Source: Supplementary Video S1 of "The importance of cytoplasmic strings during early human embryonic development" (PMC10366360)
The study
The authors review time-lapse recordings of human embryos from routine IVF treatments (conventional IVF or ICSI). They score whether cytoplasmic strings, thin strands that can cross the fluid-filled cavity of a blastocyst, are present, and compare embryos with and without them for timing of development, morphology and viability scores.

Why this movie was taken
It is an example recording used to look at cytoplasmic strings and their behaviour over time. A single embryo (labelled Well 4) is filmed in an EmbryoScope+ incubator at 37°C, 6% CO2 and 5% O2. Images are unstained transmitted light, in greyscale, with no fluorescent marker and no experimental treatment; the fertilisation method of this embryo is not stated. One panel. The printed clock runs from 96.0 h to 115.9 h over 114 frames, about 10.6 min apart on average (the paper states one recording every 10 min). No scale bar is visible.

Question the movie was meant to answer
Are cytoplasmic strings visible in this embryo, and if so, what do they connect and does anything move along them?

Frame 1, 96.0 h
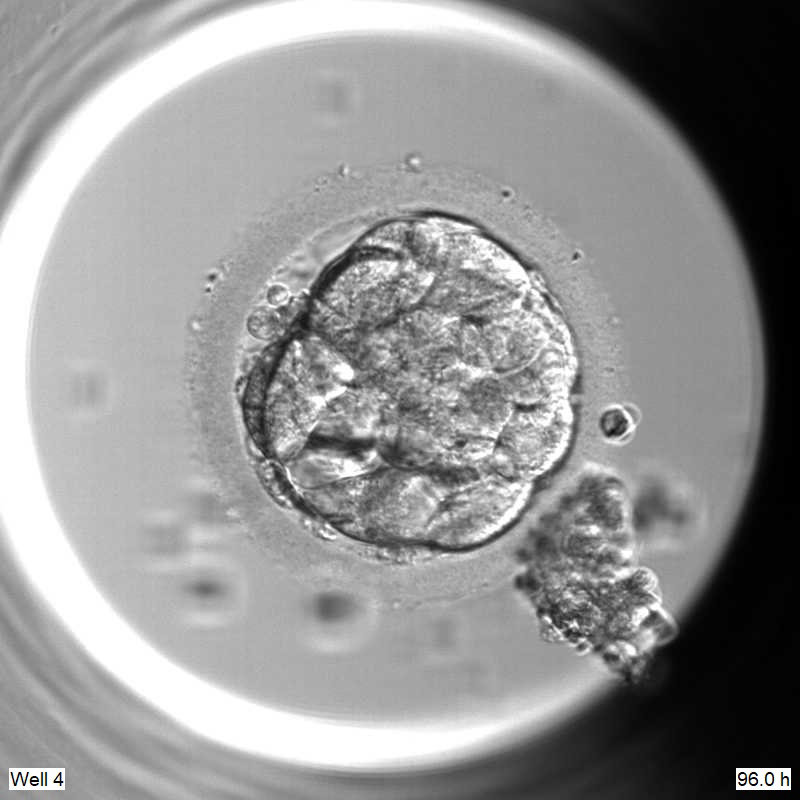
This is a human embryo on day 4, still enclosed in its zona pellucida, the thick glycoprotein coat, with a clump of what are probably cumulus cells left outside it. At this stage, outer cells normally polarise and seal to one another with tight junctions, becoming trophectoderm, while enclosed cells give rise to the inner cell mass. The trophectoderm then pumps sodium inward through Na+/K+-ATPase, water follows by osmosis, and a blastocoel opens. Cytoplasmic strings, described in other work as thin, actin-containing strands between inner cell mass and mural trophectoderm, can be seen only once that cavity exists. The recording asks whether this embryo has them, what they join and whether they carry vesicles.

At 96.0 h the embryo is a compacted morula, perhaps just starting to cavitate. Its cells are pressed into one mass with a mostly smooth outer contour, though many cell borders remain readable. A slit between cells near one edge could be a first fluid pocket, or simply a cleft where cells meet imperfectly. A few small rounded bodies sit in the perivitelline space, probably excluded fragments or polar bodies. No inner cell mass can yet be distinguished, and there are no strings to score.

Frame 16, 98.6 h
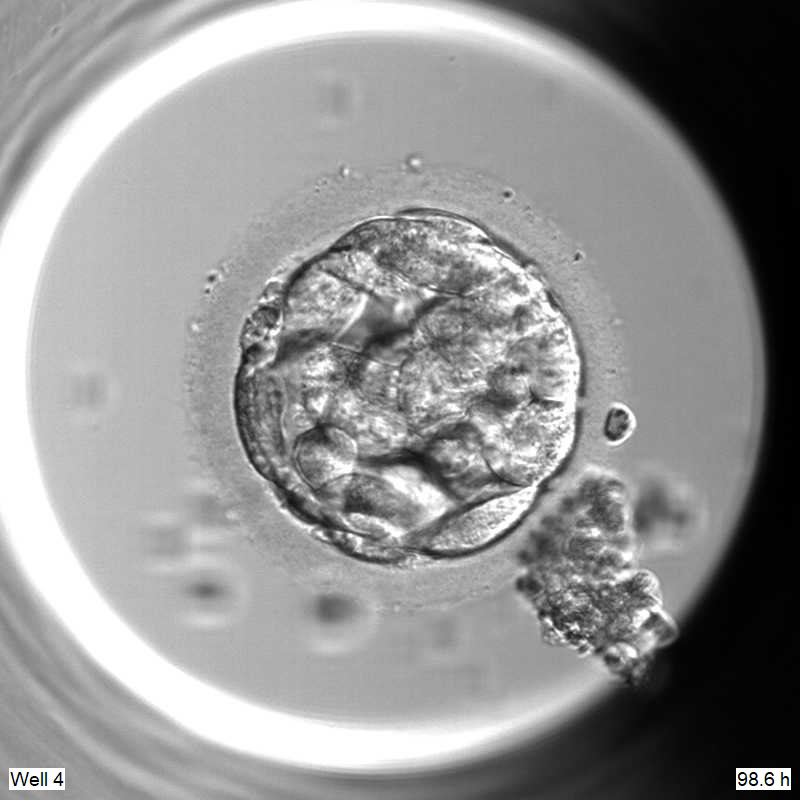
The embryo has begun to cavitate: fluid is collecting between its cells in several separate pockets rather than one. By 96.9 h a smooth wedge has appeared between cells near one edge, and by 97.4 h distinct gaps have opened there. Another gap widens on the opposite side from about 97.4 h. The earlier slit is no longer open by 96.7 h, before this gap appears nearby, so it may have been a passing cleft or a small lumen that closed again, rather than the start of the lasting pocket. Cells around the gaps shift and round up as contacts part. In mouse embryos, pumped fluid under pressure fractures cell contacts into many small lumens, which then coarsen into one blastocoel (PMC8445475); something similar is probably happening here.

The outer layer seems to be sealing and holding pressure. Its cells flatten along the margin, the embryo becomes rounder and slightly larger, and the perivitelline fragments end up pressed against the zona. No inner cell mass stands apart yet. Thin lines bordering the pockets are probably cell edges or stretched contacts, so they cannot yet be scored as strings.

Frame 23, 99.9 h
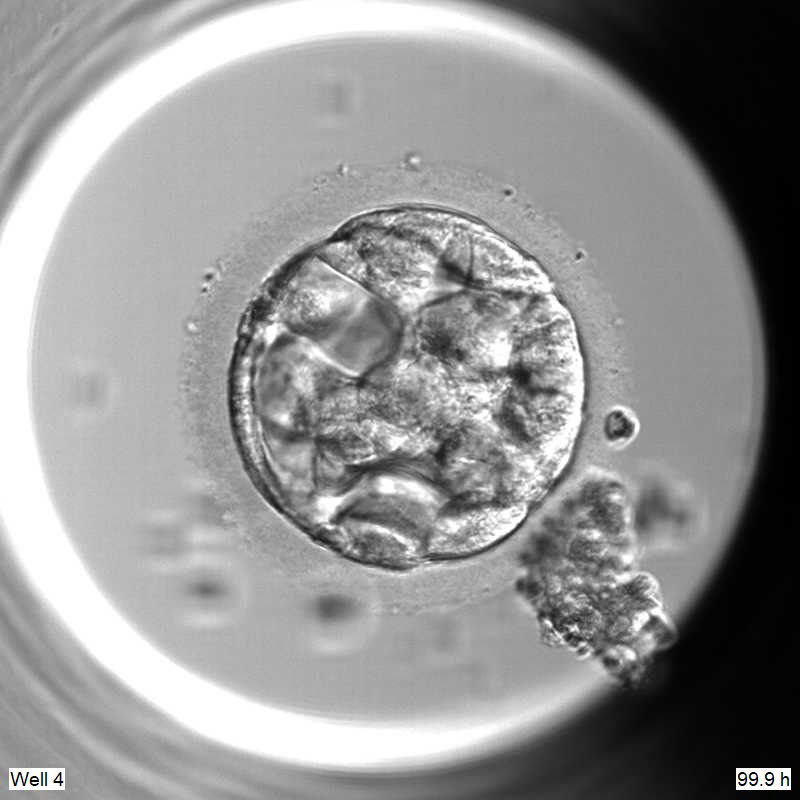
The embryo is now inflating the pockets it opened, and cells are yielding to the fluid. The largest pocket began as an angular wedge between cells and keeps straight sides until about 99.2 h. By 99.9 h it is a clear chamber whose inner face bulges into the central mass, as expected if its pressure exceeds the tension and adhesion of the surrounding cells. Its origin as a gap makes an intracellular vacuole less likely. A small triangular gap also opens where several cells meet on the opposite side from about 99.2 h, so new pockets are still forming and have not yet merged into one blastocoel.

Along one flank, clear spaces separate a thin outer layer from the interior, probably early trophectoderm being stretched. The embryo grows slightly and presses its perivitelline fragments flatter against the zona. A rounded cell beside the lower pocket loses its outline and leaves fine lines there, more likely stretched contacts than strings. The central cells are still not a defined inner cell mass.

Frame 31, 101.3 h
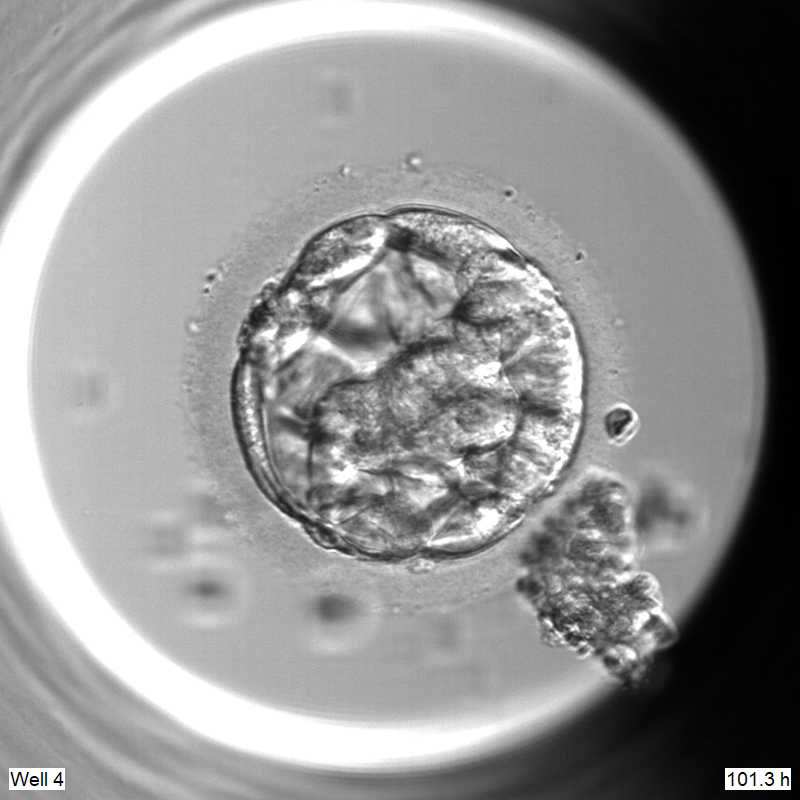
The embryo now shows one dominant cavity, as expected if lumens are coarsening, but the change comes in two steps. At 100.0 h, within one interval, the lower chamber is largely lost and the largest pocket looks smaller, while the central cells look different. The cumulus outside the zona also changes appearance in that interval, so a focus step probably explains part of this, although some fluid may have leaked, since the embryo narrows by about 1%. From about 100.6 h the largest pocket spreads toward the outer layer and, by 101.1 h, opens past the cell contact that had bounded it. Fluid could be moving between cells from small pockets into the larger one, as in mouse embryos, but the loss of the lower chamber is weak evidence for it. The embryo does not grow overall and its margin becomes slightly scalloped.

As contacts around the cavity part, the central cells gather behind a continuous, lobed front, clear from 100.6 h. They are a candidate inner cell mass, but identity cannot be read from shape alone. Outer cells flatten over the cavity, consistent with trophectoderm. Fine lines now span from outer layer to central mass; they may be stretched contacts that could become strings, or just trophectoderm borders. No vesicle movement is evident.

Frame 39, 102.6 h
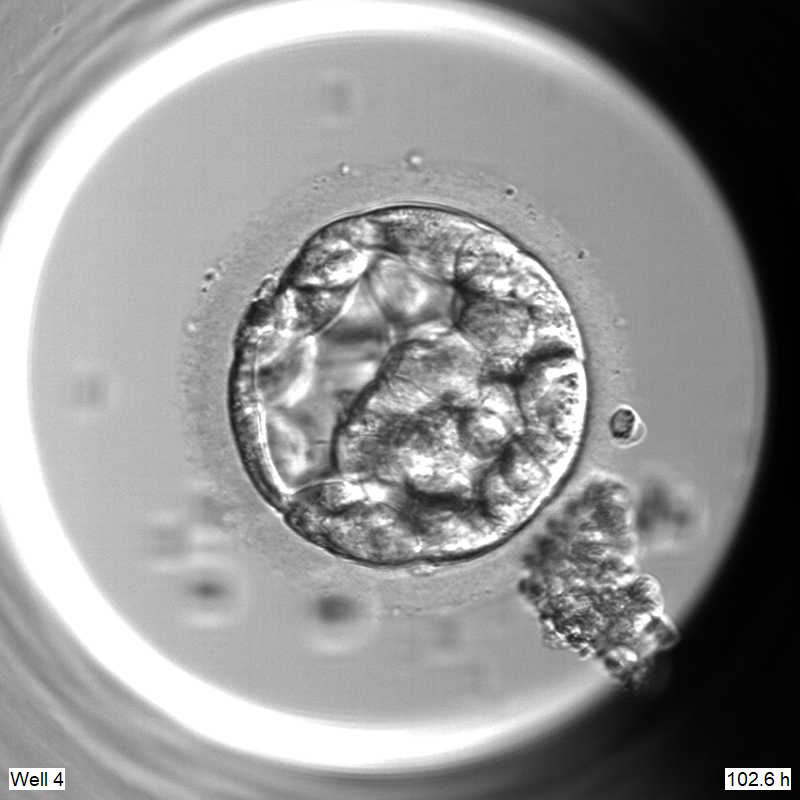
The embryo is joining its left-over pockets into one blastocoel by parting the cell contacts that divided them. A thick bridge still ties the outer layer to the central mass along one flank until 102.1 h. It is gone by 102.5 h, leaving a continuous crescent of fluid. Pressure probably pulled this contact apart, although it could have shifted out of focus. The embryo barely grows but loses its scalloped outline by 102.5 h, suggesting the outer epithelium is holding pressure again.

The central cells draw into a domed mass with a smoother face, perhaps through cortical tension and adhesion, strengthening its case as inner cell mass. From 101.8 h, cells of the outer wall bulge into the cavity.

The fine lines across the upper cavity give way to branching borders around rounded cells, so most were probably trophectoderm edges. A very short, thin process at the mass's free surface at 102.6 h could be a contact remnant or early string; no vesicle transport is evident.

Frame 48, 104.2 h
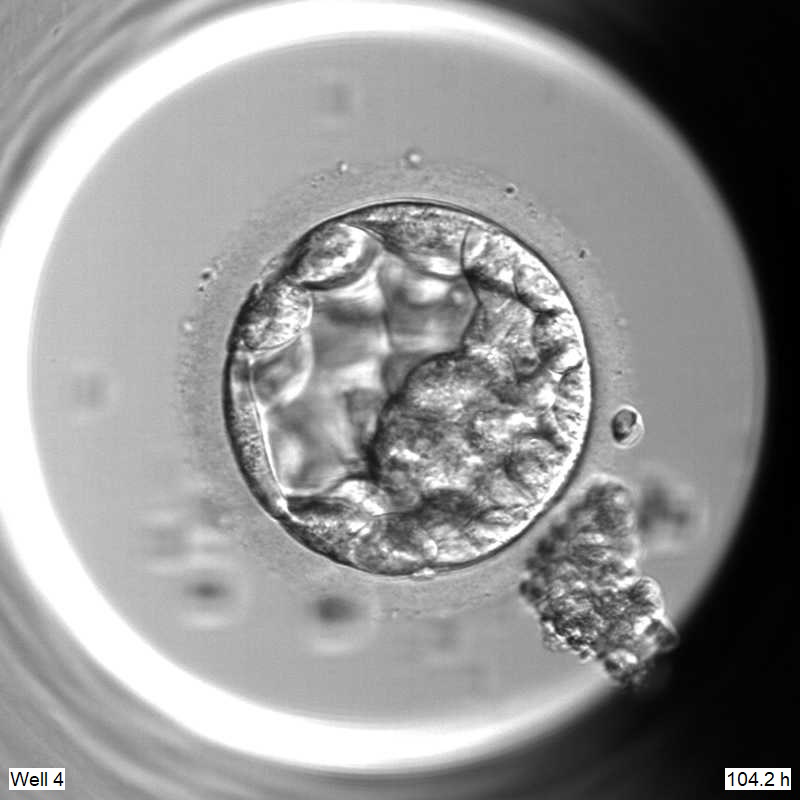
The embryo is now expanding as an early blastocyst, with fluid entering faster than it leaks. It grows by roughly 3% in diameter, and the notched margin still present at 103.3 h becomes nearly smooth by 104.2 h, so the trophectoderm seal is probably holding. The blastocoel widens as the central mass retreats to the opposite side. There, dark clefts between mass and outer layer largely close, perhaps because residual fluid drains or cells are pressed together. The mass becomes more compact, strengthening its case as inner cell mass.

Trophectoderm is stretching unevenly: cells along one flank are thin, while two neighbours remain plump and bulge inward.

At 103.7 h a clear, thin-walled loop appears on the mass's free face; it narrows by 104.0 h and is only a blurred shadow by 104.2 h. It could be a bleb or a stretched contact. The mass's lower corner stays drawn to a point against the wall, a possible string precursor. The earlier short process cannot be followed, and no definite string or vesicle transport is evident.

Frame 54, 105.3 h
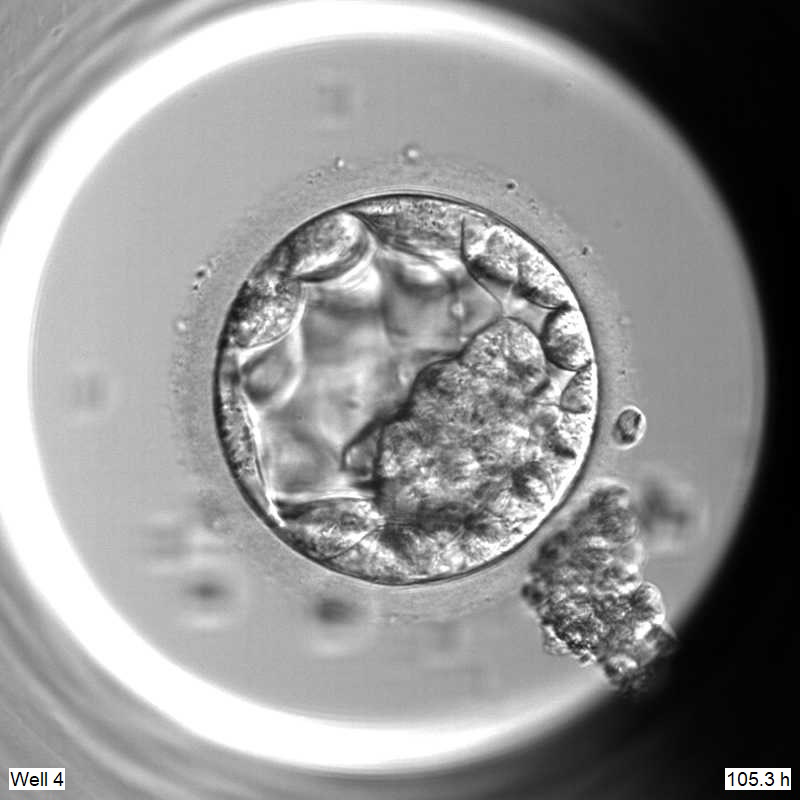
The blastocoel is pushing between the candidate inner cell mass and the outer layer, as the embryo grows another 4% or so in diameter and its last marginal notch smooths out. A cell that had bridged the mass and outer wall begins losing its wall contact by about 104.9 h. By 105.3 h it has rounded into the mass, leaving clear clefts beside plump outer cells. Fluid pressure probably peels these contacts apart while cortical tension and cell adhesion keep the mass together.

As they part, fine branching strands stay stretched across the new gap between mass and wall. These are the best string candidates so far, and favour an origin in retained contacts, but their persistence is untested and trophectoderm borders seen edge-on remain possible.

On the free face, a clear, angular projection sharpens from 104.7 h and persists. It probably corresponds to the earlier blurred loop, making a transient bleb less likely than a thin cell extension or stretched contact. A small round body near the upper strands shows no clear transport along them.

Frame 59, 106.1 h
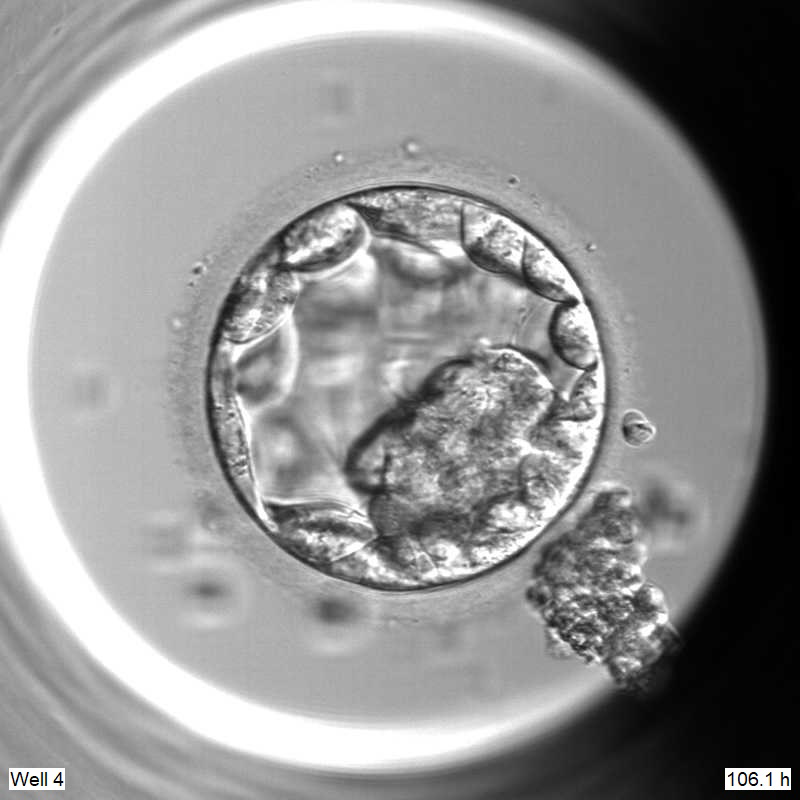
The blastocoel keeps expanding and separating the candidate inner cell mass from the trophectoderm. The embryo widens by roughly another 4%, and the mass's upper end recedes from the wall and broadens. The trophectoderm cells facing it lose their inward points and settle against the wall, suggesting that cortical tension rounds them back as contacts give way.

The branching contacts reported at 105.3 h do not persist as a network: they thin by 105.6 h. From 105.8 h, one or two very fine lines remain across the widened gap, running from near the wall toward the mass, and are still present at 106.1 h. This supports strings being drawn out of retained contacts, though a trophectoderm border out of focus could look similar. A speck on one line shows no clear movement; the earlier round body is lost, so transport remains unproven.

Another pointed attachment still holds the mass's flank to a neighbouring outer cell. On the free face, the angular projection broadens into a dark-rimmed flap, more like a cell edge than a string. Short spikes appear there around 105.8–106.0 h, possibly filopodia.

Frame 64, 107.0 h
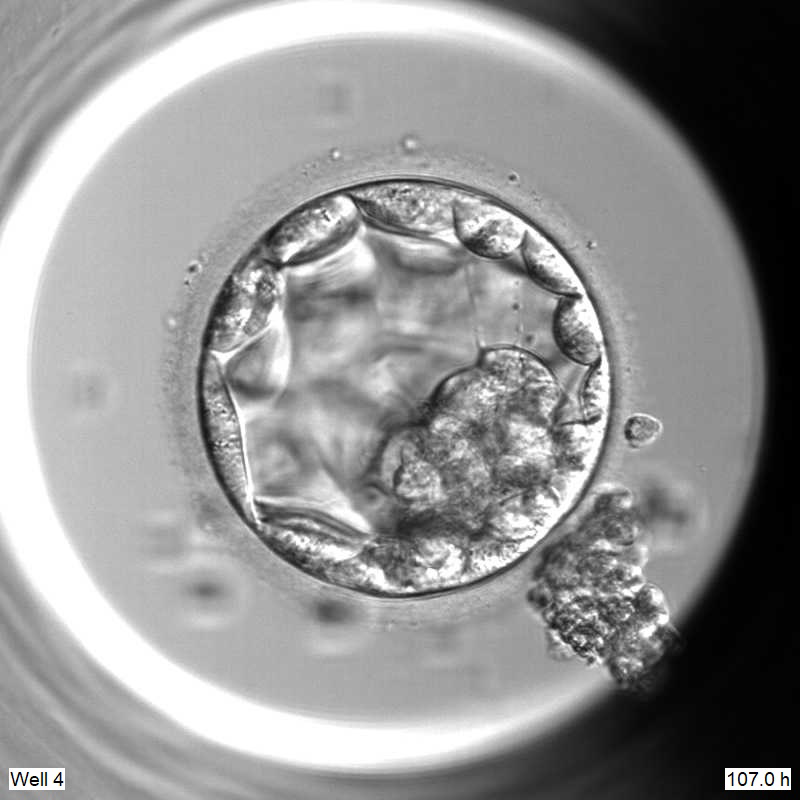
The embryo now shows convincing cytoplasmic strings, drawn across the blastocoel as expansion continues, with another 3-4% or so in diameter. One thin strand comes into view by 106.7 h and persists, running from the roof trophectoderm to the upper end of the probable inner cell mass. By 107.0 h the mass's surface is drawn to a small peak at its foot, which suggests a strand under tension and makes an out-of-focus cell border less likely.

A neighbouring strand carries small round bodies: one or two at 106.3-106.5 h, several by 106.7 h. Their spacing changes between images, consistent with vesicles travelling along it, but at 10-minute intervals individual bodies cannot be followed, so direction is unproven. Stationary swellings or drifting fragments remain possible.

The flap on the free face stays pointed until 106.8 h, then abruptly gives way to rounded lobes by 107.0 h. A contact probably released and cortical tension rounded the cells, although rotation or focus could contribute.

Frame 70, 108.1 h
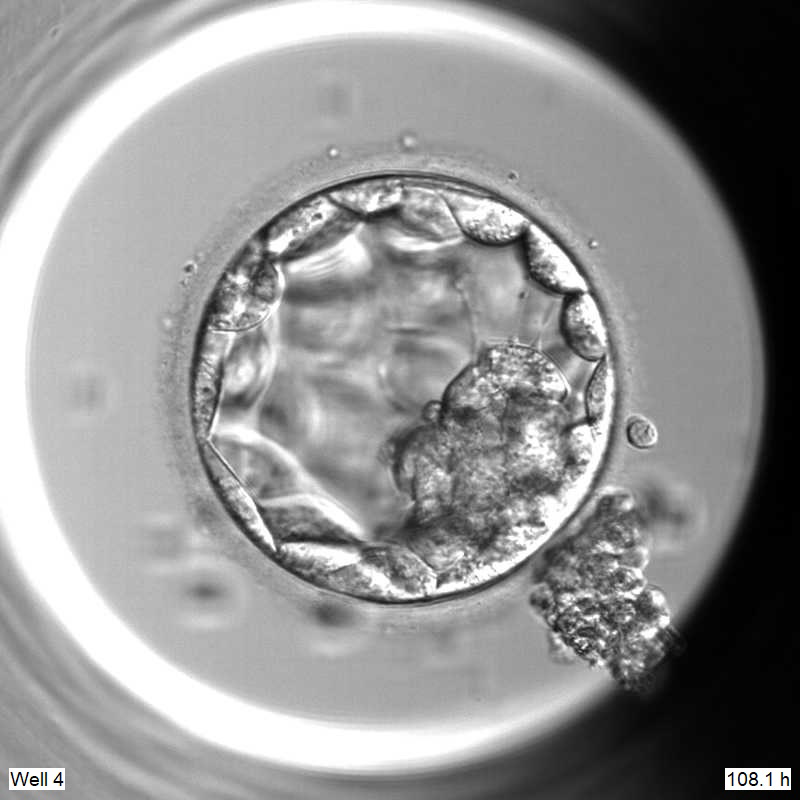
The strings persist through a small contraction and renewed filling of the blastocoel. The embryo narrows by about 1.5% at 107.2 h, just after the mass's flap gave way, then widens again for a net gain of roughly 3%. The dip is brief and probably reflects a small leak or a contraction of the trophectoderm. The strand reaching the left shoulder of the probable inner cell mass fades around 107.5–107.7 h, then is clear again by 107.9 h. Drift through focus is likelier than breakage and regrowth. By 108.1 h it bends slightly and has a swelling toward its trophectoderm end, which could be a vesicle or a local thickening.

Next to it, fine strands converge on the mass's crown, where small bumps mark their feet, so several cell–cell links probably survived separation. Fewer bodies are visible than at 107.0 h. A small body remains between mass and wall, its distance from the mass varying without a clear direction, so movement is plausible but transport remains unproven.

On the free face, a small rounded protrusion, seen by 107.4 h, is clear at 107.9–108.1 h, perhaps a bleb or a retracted contact. Trophectoderm profiles change along the opposite wall, where stretching and slight rotation cannot be separated.

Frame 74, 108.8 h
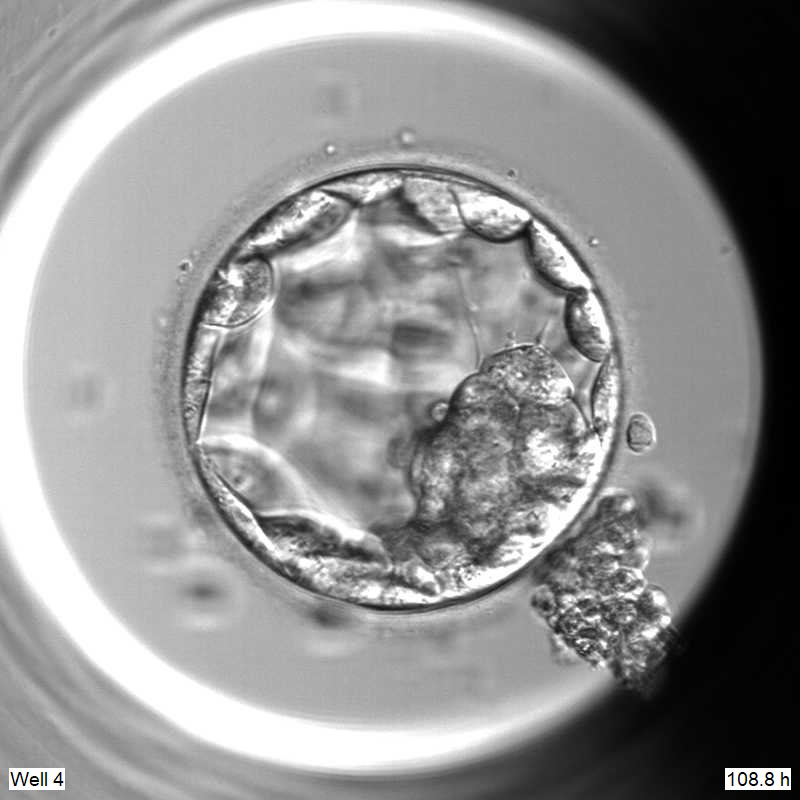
A small round body travels along a string toward the inner cell mass, the clearest transport so far. It lies on the middle strand, close to the roof trophectoderm, at 108.1 h, and its gap to the crown shrinks in every image, from about 12% of the embryo's diameter to about 2% at 108.8 h, where it sits beside another body already on the crown. The crown hardly moves and the roof is receding, so stretching of the strand would carry a fixed thickening the other way. A vesicle moving toward the mass is therefore the likeliest reading, though its identity between 10-minute images is still assumed and the motor is unknown.

Meanwhile the blastocoel keeps filling, and the embryo widens by about another 3%. Its trophectoderm stretches thinner along the lower wall, and a cleft deepens between the inner cell mass's flank and the outer cells, leaving the flank drawn to a point.

The string from the roof trophectoderm to the mass's left shoulder survives this stretching and stays traceable, strengthening the case for a real, anchored link. A body remains near its trophectoderm end, while a bead about midway barely moves between 108.6 and 108.8 h, so not all bodies move together.

The small rounded protrusion on the free face has lasted over an hour, which weakens the bleb reading, since single blebs usually retract within minutes; a retracted contact or attached fragment fits better.

